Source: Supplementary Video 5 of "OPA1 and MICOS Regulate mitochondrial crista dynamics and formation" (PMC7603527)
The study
The authors use live-cell Hessian structured illumination microscopy (Hessian-SIM), a fast super-resolution method, together with electron microscopy, to follow cristae (the inner-membrane folds of mitochondria) in cultured mammalian cells, and test what several mitochondrial proteins do by removing them.

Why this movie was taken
It shows living HCT116 cells (human colorectal carcinoma line) in which Yme1L is knocked out; Supplementary Video 4 is the control. Yme1L is an inner-membrane protease that cleaves OPA1, a protein of inner-membrane fusion. Cells were stained with MitoTracker Green (250 nM, 15 min), which labels cristae and the inner boundary membrane independently of membrane potential; it is shown in grey in a single panel. Each SIM frame took 100 ms, built from nine raw images of 10 ms exposure. The printed clock, read as seconds, runs from 0.1 to 9.9. Scale bar 1 µm. A red arrowhead appears in the first frame; the legend does not say what it marks.

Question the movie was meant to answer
What do mitochondria and their cristae look like without Yme1L, and how, if at all, do the cristae change over about 10 s?

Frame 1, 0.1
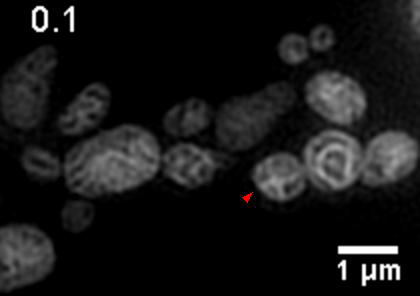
In these HCT116 cells the mitochondria form separate round to oval bodies, from about 0.5 to 1.6 µm long, instead of a connected tubular network. Each has an outer membrane around an inner membrane, which lines the boundary and folds inward as cristae, where the respiratory chain and ATP synthase sit. OPA1 fuses inner membranes and helps shape cristae; Yme1L and a second protease, OMA1, cut its long, membrane-anchored forms into short ones. In other cell types, losing Yme1L removes one set of short forms and fragments the network, so rounded mitochondria are expected here, although swelling or imaging stress could also round them and only the control can separate these.

MitoTracker Green reveals diverse inner membranes. The largest mitochondrion is packed with fine, closely spaced cristae, whereas one near the arrowhead holds nested rings, probably concentric, onion-like sheets cut in cross-section. The arrowed mitochondrion beside it has cristae that meet as partitions around darker matrix spaces. Some neighbours touch, but this frame cannot show whether their membranes are joined. The faint, poorly resolved bodies are probably out of focus, and since the dye does not report potential, they need not be depolarised. The test now is whether these cristae remodel within ten seconds.

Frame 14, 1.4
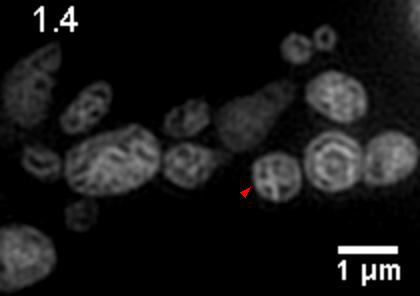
The inner membranes stay mobile without Yme1L: within 1.3 s cristae shift inside mitochondria whose outlines barely change. In the arrowed mitochondrion the partitions persist but move gradually, until their junction lies off-centre and they form a tilted cross, redividing the matrix spaces. Its onion-like neighbour keeps its nested plan, while the closed inner ring becomes a stronger arc on one side and weakens on the other. The folds in the largest mitochondrion also change course.

Fluid membrane sheets probably bend and slide while anchored to the boundary membrane, but a small roll or tilt of the whole organelle through the optical section could give similar patterns, so I would not call this crista fusion or fission. A dark gap now separates the arrowed mitochondrion from its onion-like neighbour, which suggests they were pressed together rather than fused. Whether this motion is slower or faster than normal needs the control.

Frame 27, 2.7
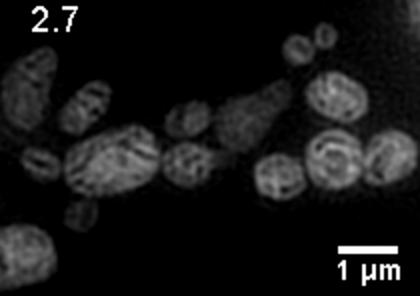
The cristae keep redividing the matrix while the mitochondria themselves stay separate, and I see no organelle fuse or divide. In the arrowed mitochondrion the cross gradually loses its contrast in the upper half, where membrane signal fills the dark matrix spaces. The lower partition still stands between two matrix pockets. Cristae may be sliding or folding into that half, or a sheet may be tilting flat to the optical section, so this need not be membrane loss or fusion.

The onion-like neighbour keeps its core and the matrix crescent outside its upper arc, which was there from the start; one end of that crescent deepens into a distinct pocket while the opposite layers become less distinct. The nested sheets are probably shifting or tilting off-centre. On its other side, the next mitochondrion changes more plainly: from about 2.0 a bold curved crista sharpens along a matrix space near the contact. In the largest mitochondrion, wavy folds give way to straighter, slanted ones at one end.

The arrowed mitochondrion drifts a few hundredths of a micrometre back toward its onion-like neighbour, but a narrow gap remains, so they are neighbours that were pressed together, not fused.

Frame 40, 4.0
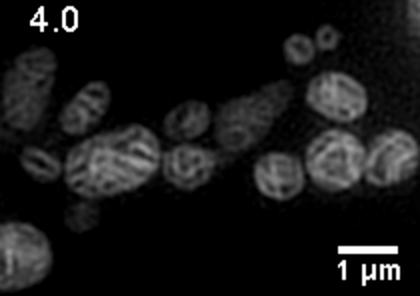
Cristae in the largest mitochondrion regroup into a clearer stack while its outline hardly changes. At 2.7 its centre was a diffuse mass of membrane signal. From about 3.3 slanted folds sharpen there, and by 4.0 they cross the middle with dark matrix between them. From about 3.5 a short band of membrane also begins to stand across the long axis, between this stack and the finer cristae at the other end. The sheets are probably sliding and bending, or turning edge-on to the optical section, so this need not mean new membrane.

The nested sheets of the onion-like mitochondrion also rearrange: its inner ring turns angular, and the matrix crescent is left mainly on one flank. Its neighbour on the side away from the arrowed mitochondrion adds further bold curved folds beside the first. In the arrowed mitochondrion, partitions become distinct again in the upper half, so the earlier loss of contrast there was probably reversible tilt or movement rather than membrane loss.

A small mitochondrion with a single matrix slit barely changes, which argues against wholesale movement of the sample, though a slight focus shift could sharpen several at once. I see no organelle fusion or division.

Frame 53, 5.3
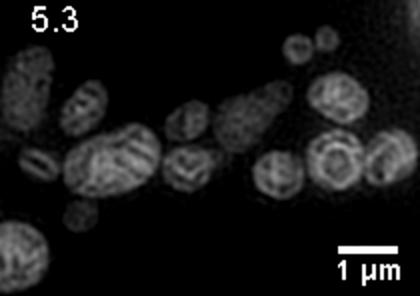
The onion-like mitochondrion recovers a closed nest of membranes. Its inner ring, angular and uneven at 4.0, closes by about 4.4, and at 5.3 it is complete but still polygonal around a diffuse core. Matrix pockets separate it from the outer layers on one side only; opposite, it lies against the boundary. The sheets were therefore probably displaced or tilted earlier, not broken, and the nested plan outlasts these distortions. A slight roll of a stable onion through the optical section would look similar.

In the largest mitochondrion, slanted cristae remain stacked at one end while those at the other blur. Between them, the band of membrane across the long axis lengthens by about 5.1 into a continuous sheet that sets off the blurred end. Its ring-bearing neighbour reshapes its inner membrane into a V, and the arrowed mitochondrion's cross again loses definition. Opposite changes within one organelle argue against a uniform focus shift and favour local bending or sliding.

The oval mitochondrion with ladder-like cristae becomes rounder, its length-to-width ratio falling from about 1.8 to 1.6, through tilt, relaxation or slight swelling. The slit-bearing mitochondrion barely changes, perhaps because its few membranes are constrained by close boundary walls. No organelle visibly fuses or divides.

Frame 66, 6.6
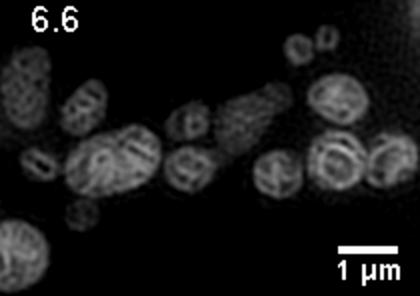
The cristae keep changing their local arrangement while the larger plan of each mitochondrion holds. In the largest mitochondrion the sheet across the long axis becomes its boldest structure: from about 5.7 to 6.3 it stands upright and straight for about 0.6 µm, roughly half the organelle's width, where it first appeared. By 6.6 it has dimmed, and a small loop sits at its upper end, perhaps the sheet's curled edge or a crista cut obliquely. The slanted stack beside it reduces to fewer distinct folds. No constriction of the outline accompanies the sheet, so this looks like internal partitioning, not division.

In the onion-like mitochondrion the closed ring of 5.3 becomes lopsided: by 6.6 it has one bold arc, with separate arcs and matrix outside it on that side and crowded layers opposite. Its sheets probably shift or tilt around a stable arrangement, though slow rolling of the organelle fits too.

The arrowed mitochondrion regains its cross as the partitions sharpen, so its loss of definition was again reversible. The V in the largest mitochondrion's ring-bearing neighbour gives way to partitions around several small matrix pockets. No organelle visibly fuses or divides.

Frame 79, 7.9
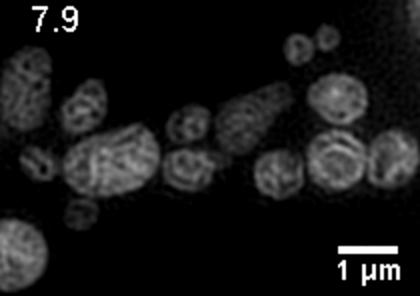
The inner membrane of the largest mitochondrion reorganises again: the small loop seen at 6.6 loses definition by about 7.0, and the straight sheet beside it sharpens once more from about 7.5. By 7.9 it again sets off one end of the organelle, at the same place as around 6.0, so it is probably the same sheet turning edge-on rather than a new one. Slanted cristae persist at the other end, and the outline still shows no matching constriction.

The slit-bearing mitochondrion now changes too: its single matrix slit swings to a steeper angle and becomes keyhole-shaped, wide and dark at the end nearest the largest mitochondrion and narrow at the other, but it stays continuous. That weakens my earlier suggestion that close boundary walls hold its membranes in place. The ladder-like cristae of the oval mitochondrion beside it also rearrange, leaving smaller matrix pockets. In the onion-like mitochondrion's outer neighbour, a bright fold bows inward and a matrix pocket opens between it and the boundary.

The onion-like mitochondrion stays lopsided, with bold arcs on one side and crowded layers opposite, and the arrowed cross weakens again. Small tilts could contribute to all of this. I see no clear organelle fusion or division.

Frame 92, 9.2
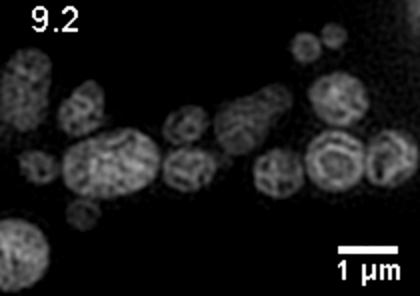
The cristae in the largest mitochondrion order and then disorder within about a second. The straight sheet seen at 7.9 weakens by 8.2, then sharpens around 8.8, meeting a slanted sheet at an angle beside a clear stack. By 9.2 this stack gives way to a finer, mottled membrane pattern, while the organelle's angular shoulder rounds off. The sheet dims but its remnant keeps its place, so it probably tilts in and out of view rather than disassembling, and I still see no sign that it prepares for division. The shape change could bend the internal sheets, though a roll through the optical section would alter both.

The slit-bearing mitochondrion becomes rounder as its matrix slit breaks into small pockets at 8.4–8.5, rejoins by 8.7 and shortens again by 9.2, so the break is a brief change of view or arrangement. The onion-like mitochondrion closes its core ring again inside clear matrix, and the arrowed cross re-forms, so both plans again outlast their distortions.

The faint, tapered mitochondrion shows a slight waist near its tip at about 8.4–8.6 and again at 9.2, with curved cristae crossing it, but it stays whole. Two small mitochondria drift steadily together by about 0.1 µm, probably carried by shared cytoplasmic motion or a tether.

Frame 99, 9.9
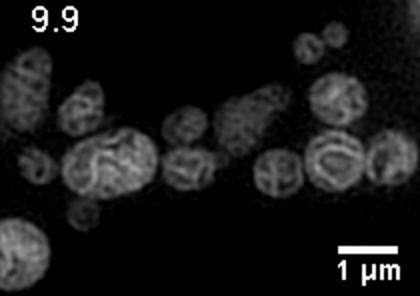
The inner membrane of the largest mitochondrion orders itself again: the mottled pattern at 9.2 resolves by about 9.5 into a bold sheet across one end, and by 9.9 this sheet joins slanted folds beside it. A sheet stood at this same place around 6.0, 7.9 and 8.8, so one sheet is probably turning edge-on repeatedly rather than forming anew. As it sharpens, the small mitochondrion beside the tapered one loses its matrix pockets and becomes diffuse, which argues against a uniform focus change.

The onion-like core becomes angular again and the arrowed cross persists. The tapered mitochondrion keeps only a shallow waist and its tip does not separate, so I see no fission.

Over ten seconds, then, cristae without Yme1L shift and reorganise within seconds inside separate, rounded mitochondria, with no clear organelle fusion or division. Yme1L is therefore not essential for such movement, though organelle rolling may contribute, and only the control can show whether its rate or the crista shapes are abnormal.

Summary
Mitochondria fold their inner membrane into cristae, which carry the ATP-making machinery and partition the matrix. OPA1 helps shape this membrane and fuse it between organelles, and Yme1L is one of two proteases known to process OPA1. In these Yme1L-knockout HCT116 cells, MitoTracker Green shows separate, mostly rounded or oval mitochondria throughout, with no clear fusion or division.

Their cristae keep moving. The onion-like mitochondrion has a matrix crescent from the start, an angular ring at 4.0, a closed polygonal ring at 5.3, lopsided layers by 6.6–7.9 and an angular core at 9.9. The arrowed mitochondrion's cross-shaped partitions fade and return. The largest mitochondrion goes from diffuse folds (2.7) to a slanted stack (4.0–5.3); from about 3.5 a sheet develops across its long axis, boldest around 6.0, 7.9, 8.8 and 9.9 and weaker between. A small mitochondrion's single matrix slit becomes a tilted keyhole by 7.9 and only briefly breaks into pockets at 8.4–8.5. Sheets probably bend and slide, but organelles rolling through the optical section could contribute.

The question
The movie answers the question partly. Without Yme1L, these mitochondria are discrete and rounded, with varied cristae: dense folds, cross-like partitions and concentric layers, all visible at 0.1. The one control field (Supplementary Video 4) holds mostly elongated tubules with ladder-like transverse cristae, plus one or two rounded bodies, so the difference fits fragmentation without Yme1L, as reported after YME1L knockdown in other human cells (PMC6321463). In the knockout, crista patterns change visibly within a second yet stay partly recognisable: their similarity (1 meaning identical) falls to about 0.7–0.8 after 1 s and 0.35–0.6 after 4 s. Control cristae also change within a second, and this pair gives no sign that the knockout is faster, though organelle movement and different shapes make it a poor test of speed. Yme1L is therefore not essential for rapid change in crista appearance, and probably not for crista movement. One optical plane cannot separate remodelling from tilt, or prove crista fusion or fission. Whether shape or speed is truly altered needs counts across many cells.

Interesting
The onion-like mitochondrion recovers its nested plan after repeated distortion (4.0, 5.3, 7.9, 9.2). Its layers may be held by stable junctions or by membrane curvature; in other human cells, onion-like cristae accompany loss of crista junctions (PMC7425215). I am confident of the recurrence, but not of the three-dimensional form. Correlative electron tomography could show whether the layers connect.

A sheet in the largest mitochondrion fades and sharpens at one fixed place (6.0, 7.9, 8.8, 9.9). It is probably one sheet turning edge-on, and it could divide the matrix. The recurrence and position are clear, its function unknown. Fast volumetric imaging, plus photobleaching of a matrix fluorescent protein on each side, would test whether the sheet is a barrier.

Some mitochondria become rounder. The length-to-width ratio of the oval one beside the onion falls from about 1.3 to 1.1 with no change in area, and that of the ladder-bearing one from about 1.9 to 1.4 with a rise in area of 10–20%; the arrowed and onion-like ones do not change. Rolling, relaxing or swelling under illumination could each contribute, and bodies in the control change shape too. The change in outline is fairly certain, the cause unknown. Volume measurements at lower light doses, in knockout and control cells, would separate these.

